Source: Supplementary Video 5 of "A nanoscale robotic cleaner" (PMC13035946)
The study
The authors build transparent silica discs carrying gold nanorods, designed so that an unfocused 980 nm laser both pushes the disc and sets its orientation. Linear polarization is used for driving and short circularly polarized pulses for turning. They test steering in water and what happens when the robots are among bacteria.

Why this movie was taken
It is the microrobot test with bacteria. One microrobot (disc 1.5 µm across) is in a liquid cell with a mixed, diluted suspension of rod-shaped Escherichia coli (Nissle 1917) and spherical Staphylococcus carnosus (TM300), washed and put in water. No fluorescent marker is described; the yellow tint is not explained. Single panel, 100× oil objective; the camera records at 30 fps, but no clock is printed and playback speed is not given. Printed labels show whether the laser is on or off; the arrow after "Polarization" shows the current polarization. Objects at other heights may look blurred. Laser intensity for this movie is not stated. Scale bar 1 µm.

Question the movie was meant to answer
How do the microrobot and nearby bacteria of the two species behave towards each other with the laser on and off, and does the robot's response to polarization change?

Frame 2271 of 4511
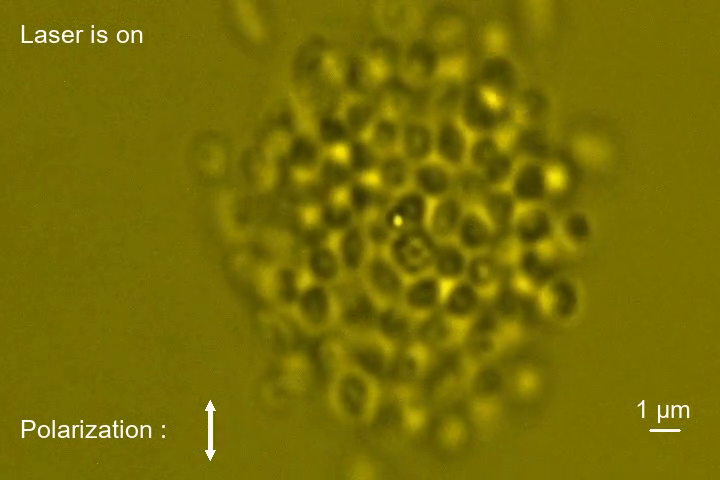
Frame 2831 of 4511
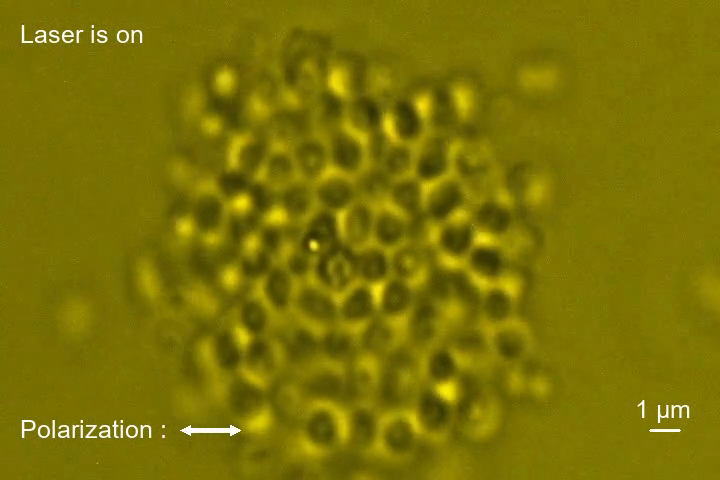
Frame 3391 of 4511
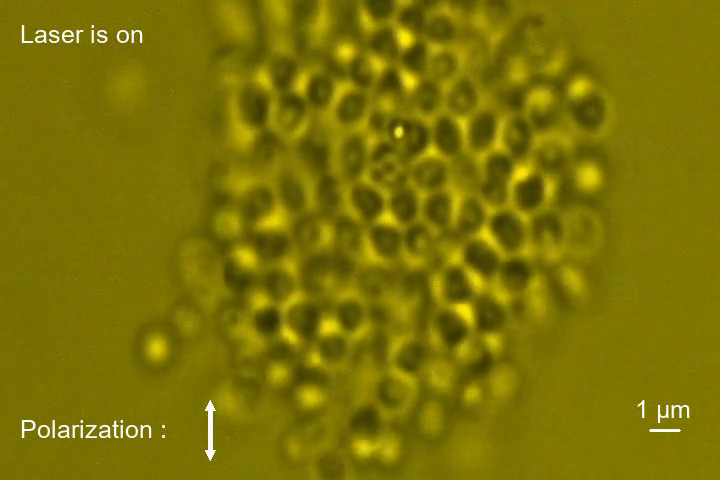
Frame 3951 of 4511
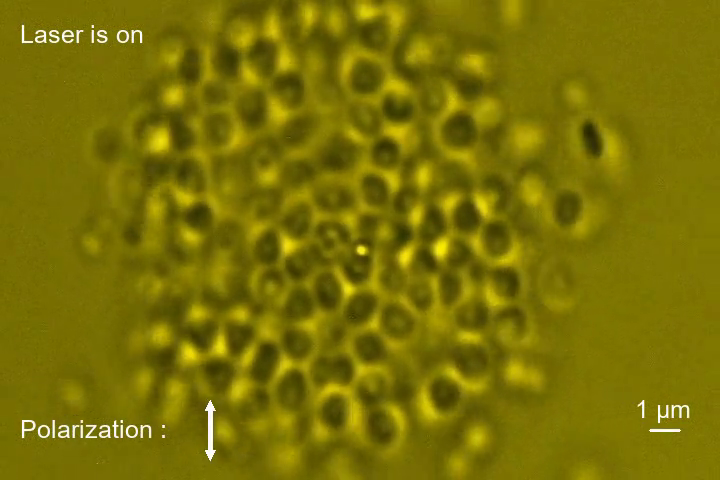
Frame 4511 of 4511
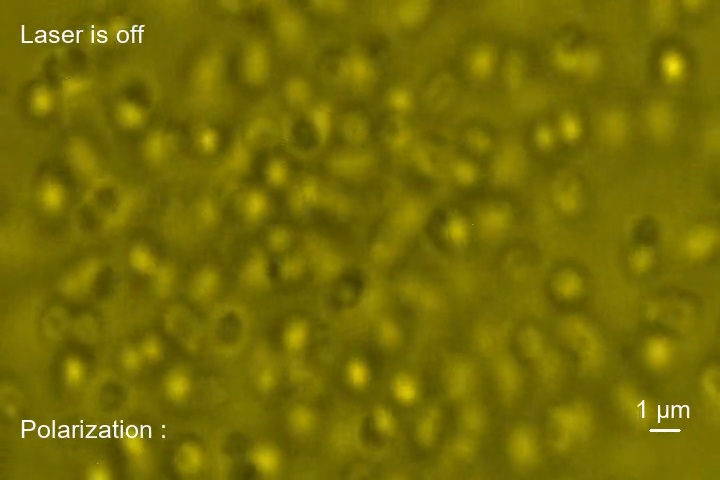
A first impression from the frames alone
The raft empties from its centre faster than simple Brownian spreading should allow. Seen: at frame 4255 the cells around the robot are packed edge to edge. By frame 4383, about 3.6 s after switch-off at 30 fps, the region near the robot holds only scattered cells, roughly two to three times fewer per area by eye, and cells lie across the whole field at many heights. Established: a 1 µm sphere in water diffuses at about 0.4 µm²/s, slower near a wall, so each axis spreads by under 2 µm in 3.6 s. Inference: for a disc about 7 µm in radius, that should loosen the rim and leave the projected density at the centre nearly unchanged. This questions Note 8, which said the spread fits Brownian motion. Possible causes are stored repulsion between like-charged cells in low-salt water, short-lived flow as the heated water cools, swimming E. coli stirring the mass, or release of a compressed multilayer. A repulsive burst would mean light packs the cells against a real pressure, which could be measured from the expansion.

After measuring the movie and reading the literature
Packed bacteria swell apart when the light stops
In the one release filmed, the raft of bacteria packed around the micro-robot swells as a whole by about 4-8% in area per eight movie frames when the laser goes off; separate random walkers would not do this, but crowded particles freed from a squeeze can, although the cause was not tested.

What was not tested comes first. This is one release, seen at every eighth frame, with an unsettled clock. Whether motion is ballistic or diffusive could not be decided, and salt, refocusing and non-motile controls are absent. The expansion is seen; its cause is inferred.

The first reader saw the bacterial raft loosen after the laser goes off and argued that its centre thins too fast for Brownian spreading. The loosening is real. With the laser on, the raft turns almost as a solid body and its area changes by -1.4% to +0.4% per eight frames in nine steps of nine. Around switch-off rotation stops and area grows: +3.9% in the step before the label changes, then +7.5%, +5.0% and +4.3%, with 96-157 fitted features per label-off step. In the first two label-off steps displacement points outward and rises with distance, and inner cells move too. Later the interior barely moves while the outer part does, so uniform swelling is claimed only for those two steps.

The raft does not empty from its centre. Dark cells within 3.3 µm of a fixed central point fall from about 31 to about 20, about 1.5-fold rather than two- to threefold, and some of that may be defocus.

Is this more than Brownian motion? For independent walkers, yes: a packed start without repulsion shows no central dilation. But cells exclude each other. Simulated hard discs, squeezed to the observed density and released, expand by 8.4%, 5.2% and 3.4%, the same product as the data, x1.18. Stored charge is therefore not required.

The match is not proof. It uses a late-movie diffusion value that did not grow with lag, while early cells gave a third of it. With a value half as large the model gives x1.11, too little, and simulated random motion exceeds the measured residuals. Soft charged discs fit equally well. I put crowded collective diffusion at about 60% and charge repulsion as main drive at 25%. Single-cell steps just after release were smaller than later ones, which speaks against a burst, but those peaks hold only 11-26% of cells.

Matching Fig. 4a panels to frames shows the file is sped up or cut unevenly, so the first reader's 3.6 s is not secure.

The paper says the cluster disperses immediately, with bacteria diffusing away, and cites likely Coulomb repulsion; no expansion measurement was found in the parts read. The nearest opened paper, PMC8901786, reports immediate dispersal of heat-assembled silica beads. What remains new is a measured dilation in one bacterial raft: a new case of a known kind.

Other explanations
1. Charge repulsion beyond hard contact as the main drive (25%; likely a contributor). For: Milli-Q water; the paper says cells stay separated by electrostatic repulsion; the low early D*t leaves room for extra pressure. Against: soft discs give +0.090, +0.049, +0.040, so the movie cannot tell them from hard ones.
2. Independent Brownian spreading only (under 3%): simulated central dilation near zero, measured dilation coherent.
3. Defocus alone (under 3%): it cannot give ordered outward displacement rising with radius at 4273-4289. Defocus surely adds to the loss of sharp cells.
4. Cooling, convective or thermo-osmotic flow (about 7%): convection computed below 2 nm/s (authors' simulation); thermo-osmotic flow not measured.
5. Swimming cells (about 2%): early motion is ordered, but fast movers could be missed by the matching.
Clock, which cuts across all of these: matching Fig. 4a panels to frames about 2441 (248 s), 3729 (547 s) and 4345-4353 (593 s) by eye shows the file is sped up or cut, unevenly, about 2-7 times. If 30 fps held after switch-off, late steps imply D about 0.2-0.27 µm²/s, plausible near a wall; if not, the first reader's 3.6 s is wrong. I could not settle this. The comparison per movie step avoids the clock but leans on the weak D*t.

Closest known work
PMC8901786 (opened by keyword passages): heat-driven reversible assembly of silica beads on graphene oxide; beads disperse as soon as the laser is off. Same: thermophoretic packing, immediate release. Differs: the reversible test there uses beads; no release displacement field in the passages read. PMC10447564 (not opened; title and opening only): opto-thermophoretic tweezers for colloids and cells. PMC13035946 (source, opened): same event, described qualitatively. Left as new: the measured dilation and radial profile of one released bacterial raft. Faster collective diffusion in crowded repulsive particles is established knowledge; four searches found no such measurement on bacteria but cannot exclude one.

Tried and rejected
Windowed correlation flow: noisy, contaminated by rotation. Patch matching without a uniqueness test: at chance late. Image-difference spectra: inconsistent between wavenumbers. Longer-lag self-displacement fits: three of the lag-2 and lag-3 fits outside the early window hit the width limit, and the rest were weak, so square-root-of-time growth, the first reader's own test, was not decided. Nearest-neighbour spacing: double detections. Two-run simulation: superseded by a check. Affine fits after 4297: too few fitted cells and in conflict with the radial profile at 4297-4305.

